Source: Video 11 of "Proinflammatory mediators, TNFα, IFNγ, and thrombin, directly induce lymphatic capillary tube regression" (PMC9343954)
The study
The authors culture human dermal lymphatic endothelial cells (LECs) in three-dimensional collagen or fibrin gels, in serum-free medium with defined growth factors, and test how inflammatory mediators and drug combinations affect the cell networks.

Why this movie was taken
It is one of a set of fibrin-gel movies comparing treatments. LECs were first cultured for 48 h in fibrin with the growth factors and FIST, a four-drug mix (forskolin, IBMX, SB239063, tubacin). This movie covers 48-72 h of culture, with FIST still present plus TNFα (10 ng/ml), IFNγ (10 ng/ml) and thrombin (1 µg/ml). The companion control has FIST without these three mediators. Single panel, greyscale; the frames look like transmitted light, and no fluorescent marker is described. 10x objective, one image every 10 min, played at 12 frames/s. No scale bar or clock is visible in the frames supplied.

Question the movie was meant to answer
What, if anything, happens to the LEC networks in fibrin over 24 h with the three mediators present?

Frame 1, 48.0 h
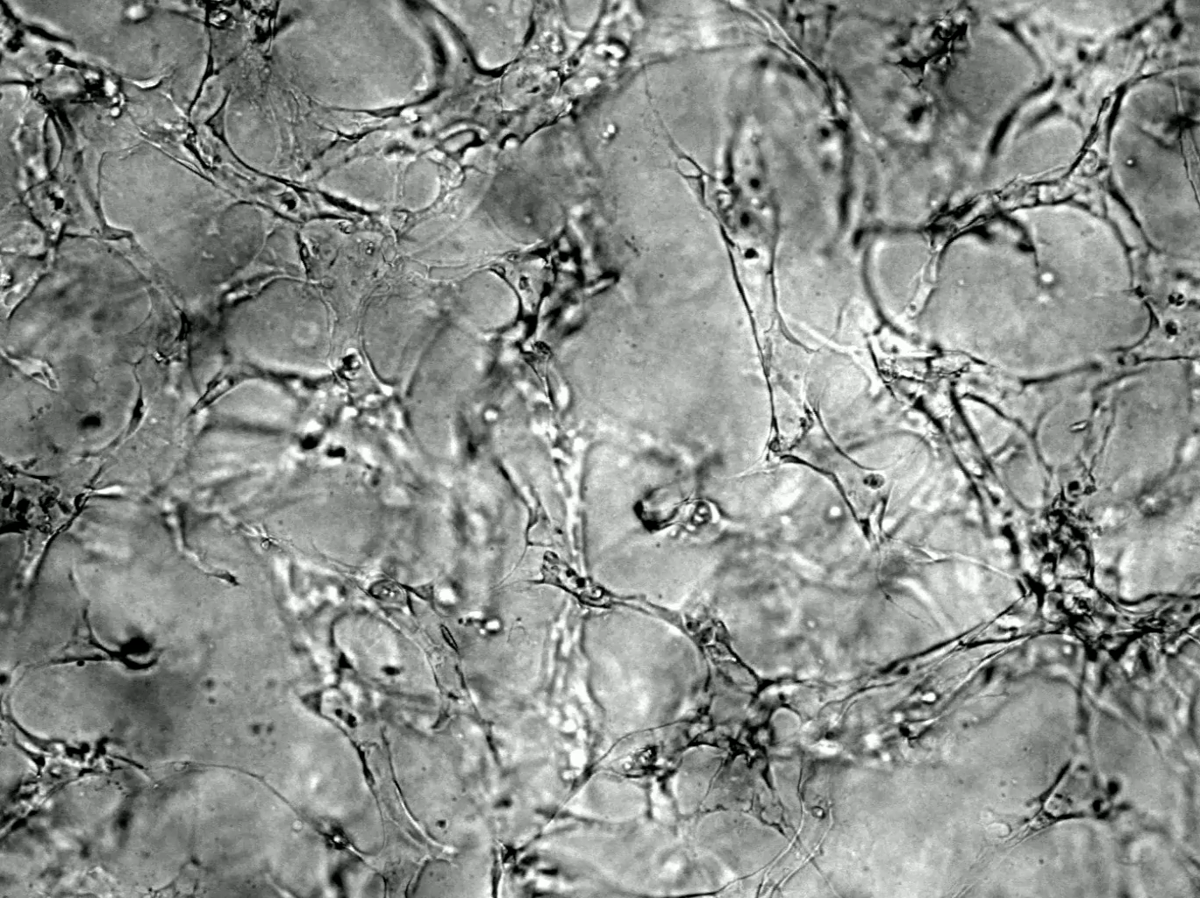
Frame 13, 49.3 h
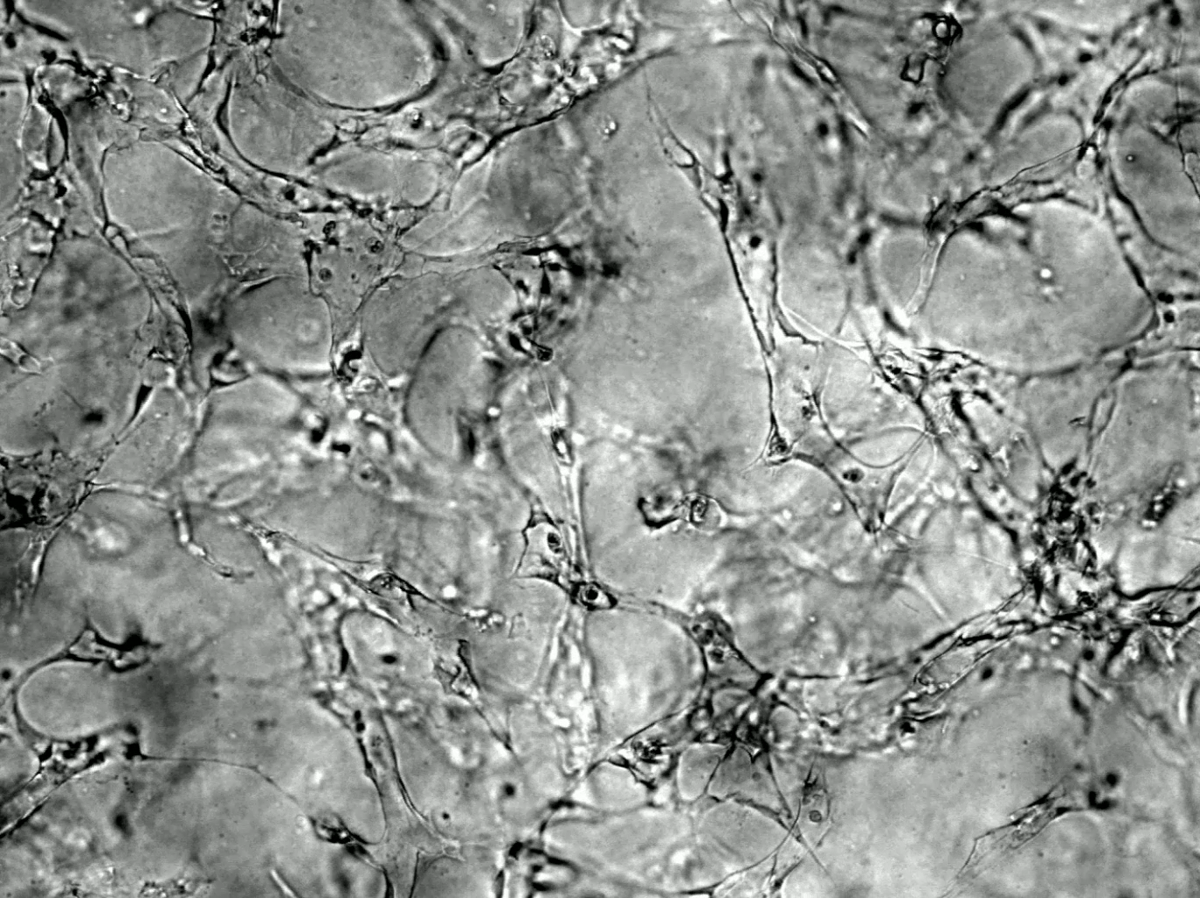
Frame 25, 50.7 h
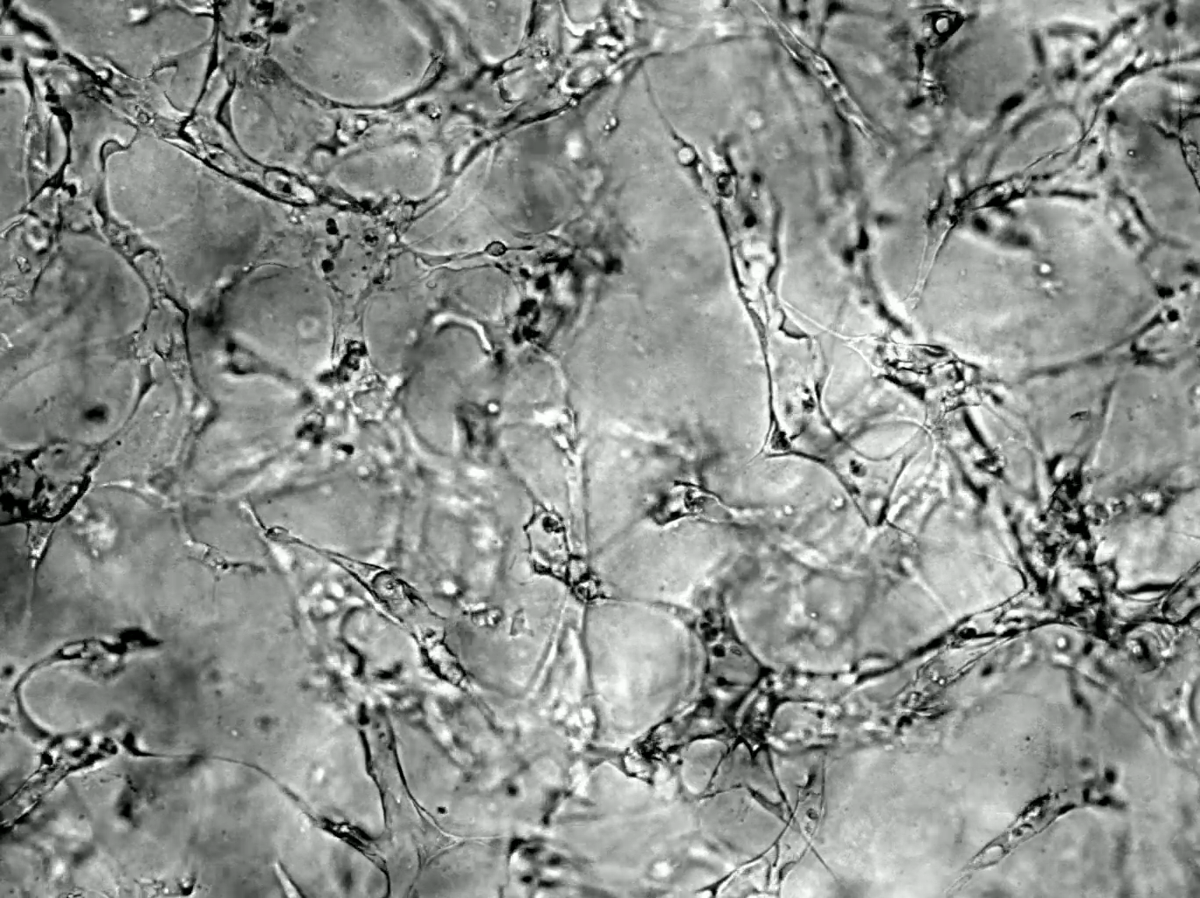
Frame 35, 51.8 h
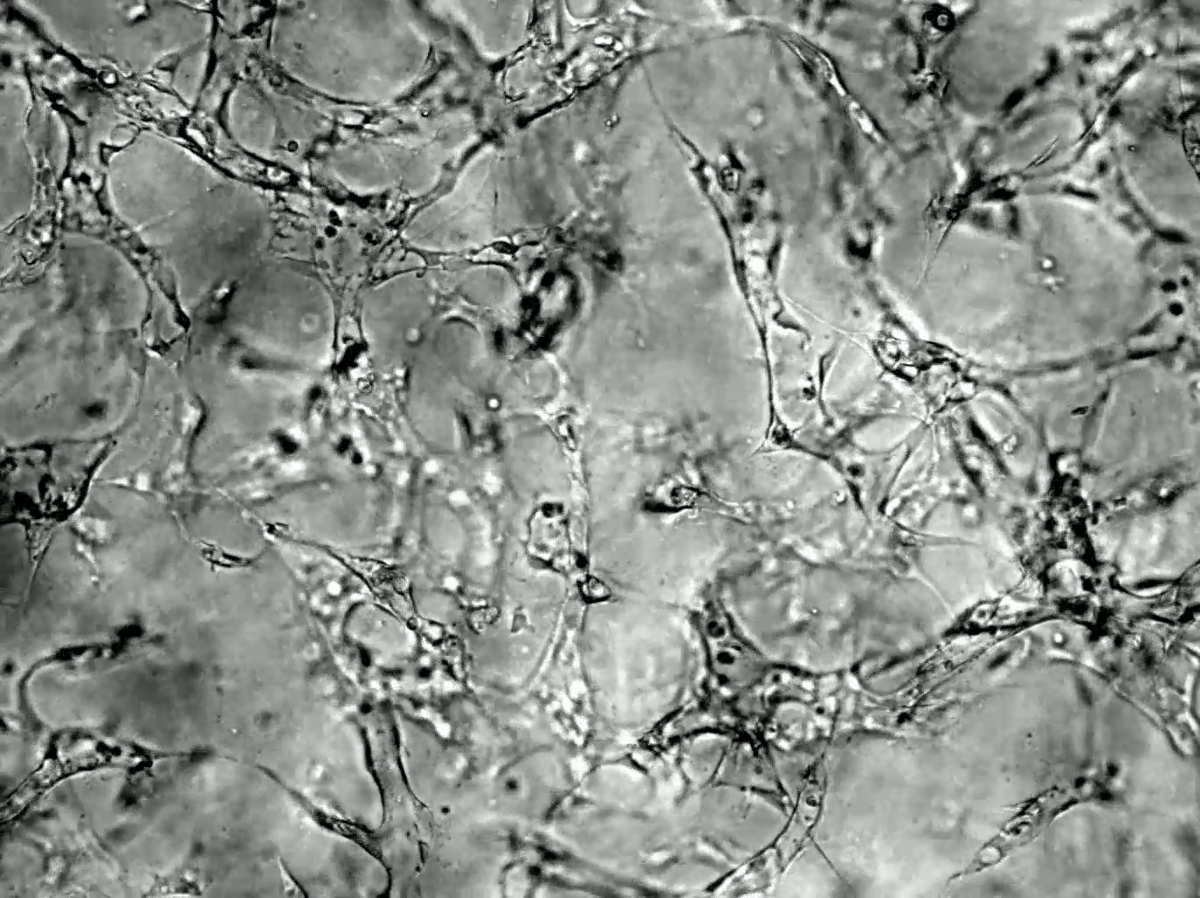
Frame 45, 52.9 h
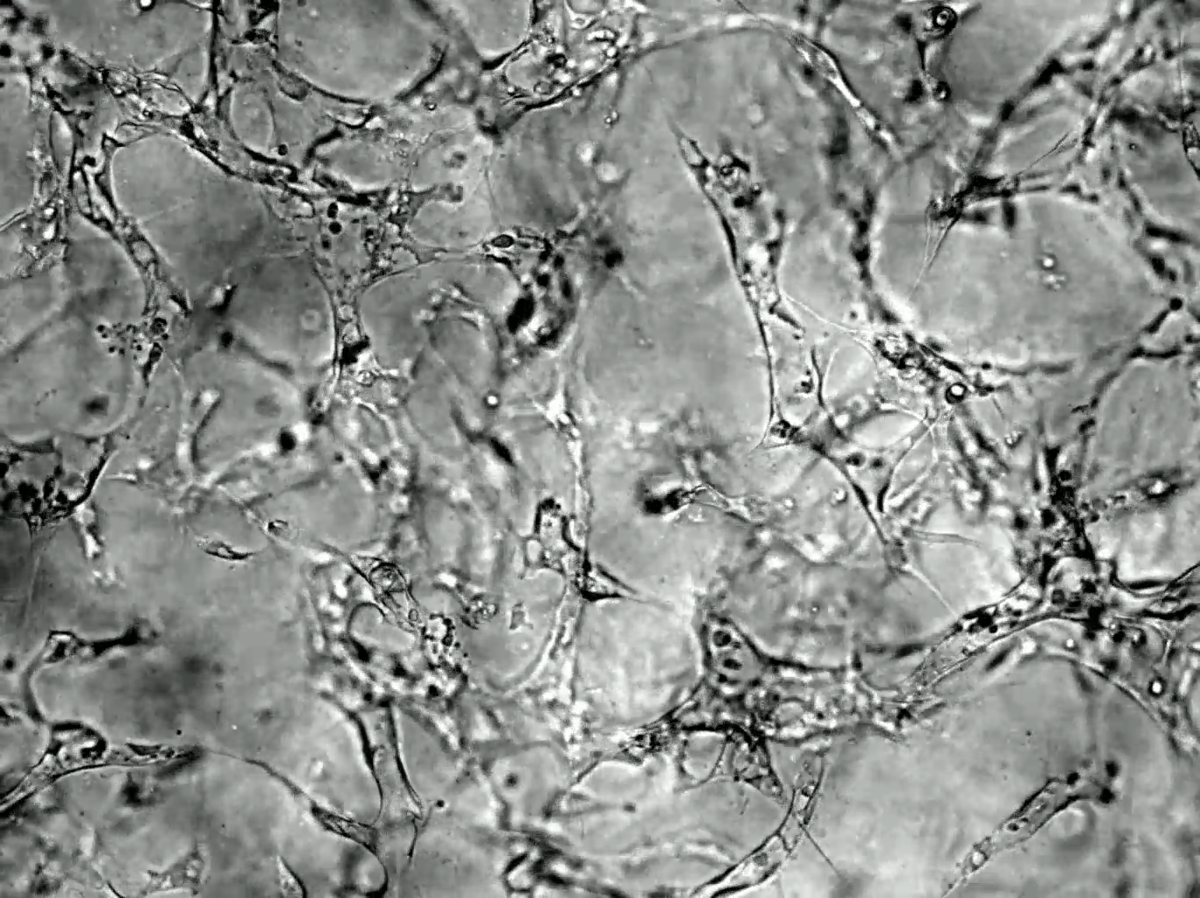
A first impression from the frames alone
A faint straight line seems to reappear late where an oblique LEC process stood many hours earlier, as if fibrin kept a track. Seen: an oblique, slightly out-of-focus process crosses this pocket from 48 h and is clear at 52.7-54.2 h. It is lost from view as neighbouring cells withdraw. At about 69.2-71.2 h a faint, straight, bead-free line lies in nearly the same place with nearly the same slope, in gel that looks cell-free. Established: endothelial cells can align fibrin by pulling and can leave proteolytic tunnels or basement-membrane sleeves. Inference: the late line may be an aligned fibrin bundle or empty track that outlived its maker. If so, the network could lose its cells but keep a physical map of its layout. The match is by eye on a very faint feature, and a retraction fibre or a deeper process returning to focus remains possible.

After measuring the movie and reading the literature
A lost cell process's line reappears hours later
In one spot of a collapsing lymphatic cell network, a thin line reappears about nine hours after a cell process vanished, along almost the same course, but no clear trace is visible in between, so a regrown or re-tightened strand is more likely than a lasting visible imprint.

What cannot be tested comes first: a single transmitted-light plane cannot tell a cell process from a fibrin strand, so the first reader's 'fibrin kept a track' is undecided. The coincidence itself is real, but it is one line in one movie.

After registration on a stationary speck, the early process lies at 47-49 degrees and 3-4 px from my reference axis. The late line agrees within about 2 px in 5 of 5 windows and within about 4 degrees in 4 of 5. A blind search of 12,464 random lines in the pocket at frames 186-200 put the eight strongest at that place and angle. Stationary debris does not sharpen with the line, although whole-frame sharpness correlates moderately (r = 0.48), so a focus contribution remains possible.

The history argues against a lasting visible imprint. The process is present in frame 60 and gone in frame 61. Over the next nine hours the averaged gel shows 0.8 grey levels, barely above controls, while an injected line of 3 levels is recovered. Two sub-blocks are slightly positive, so a very weak trace is not excluded. The line returns at about 64 h, earlier than the reader thought: first strongest beside cell remains at upper left, then towards the cord about 1.5 h later, strongest overall at frames 186-200.

I favour a thin process or membrane strand re-formed between the same two partners (about 45%). Against it, no moving tip is seen and the surrounding cells are largely debris. A slack fibrin bundle tightened by the collapsing cord is the main rival (about 25%); another depth, focus or coincidence takes about 22%.

Memory is not general even locally: a second strand lost from this pocket did not come back, so 1 of 2 evaluable strands returned. Of two other fibrin movies, 0 of 2 shows a verified cell-free line returning; each shows one living process re-entering a similar course. A whole-field survey was too contaminated by moving cord edges to count.

The source figures on this experiment show end-point tube loss and blots, not matrix traces (also 36, 37 and supplement 20). The nearest opened paper, on corneal fibroblasts in fibrin, already shows tracks left after processes retract; guidance tunnels and irreversible fibrin remodelling are also described. What remains new is one ambiguous instance in lymphatic endothelium. Labelled fibrin, a membrane marker and z-stacks would decide it.

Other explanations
(1) A cell-aligned fibrin bundle or matrix sleeve, slack and invisible in the gap, re-tightened by the collapsing cord: about 25%. For: place and angle match; straight, bead-free line; its lower end changes while it strengthens (frames 165-190); irreversible fibrin remodelling by endothelial cells is known (PMC6472805); weak positives at frames 66-74 and 101-120. Against: nothing in the other gap blocks, staged return, no return of the second lost strand.
(2) An inert track visible throughout: about 5%. Against: gap average near zero while an injected faint line is recovered.
(3) A process at another depth or focus shift, or coincidence between two persistent anchors: about 22%. For: single plane; two anchors constrain any straight line; r = 0.48 with whole-frame sharpness. Against: stationary debris does not follow; the blind search picks the same place and angle.
(4) Compression or stabilisation artefact: about 3%. Movies were stabilised and edited in After Effects and compression could hide a very faint line in the gap; the late line lasts tens of frames.

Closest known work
Nearest: PMC7552779 (opened): corneal fibroblasts in fibrin leave fibronectin tracks after processes retract, compact fibrin into tracks, and other cells spread along them. Same: fibrin, retraction, persistent course. Differs: fibroblasts, labelled matrix, no network collapse.
PMC9441561 (opened): review from the same laboratory on proteolytic vascular guidance tunnels in which endothelial cells later migrate. Differs: tunnels around tubes, no return after collapse.
PMC6472805 (opened): irreversible fibrin remodelling by endothelial cells. Differs: no return of a line.
PMC6863948 (opened): empty collagen IV sleeves after corneal vessel regression, not reused after 30 days; cites reuse in tumours.
PMC8484481 (abstract only): collagen fibres guide capillary regrowth in zebrafish fin.
Left as new: only a single unlabelled instance of a line returning at a lost lymphatic endothelial process during mediator-induced collapse in fibrin.

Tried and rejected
Whole-field ridge-return survey of Videos 10, 11, 12: first null faulty (it gave fewer real returns than displaced ones); second gave 63 returns in Video 11, 50 in Video 10 and 108 in Video 12 against displaced means of 6, 9 and 15, but montages showed many top hits were halos of moving cords, debris or out-of-focus cells, and the untreated control has them too, so it is not used as evidence. Lasting visible track: rejected. Other strands in the pocket: the upper strand (lost by about frame 106) did not return, its late values staying within controls; a vertical strand and an early fine line were too contaminated or faint to judge.

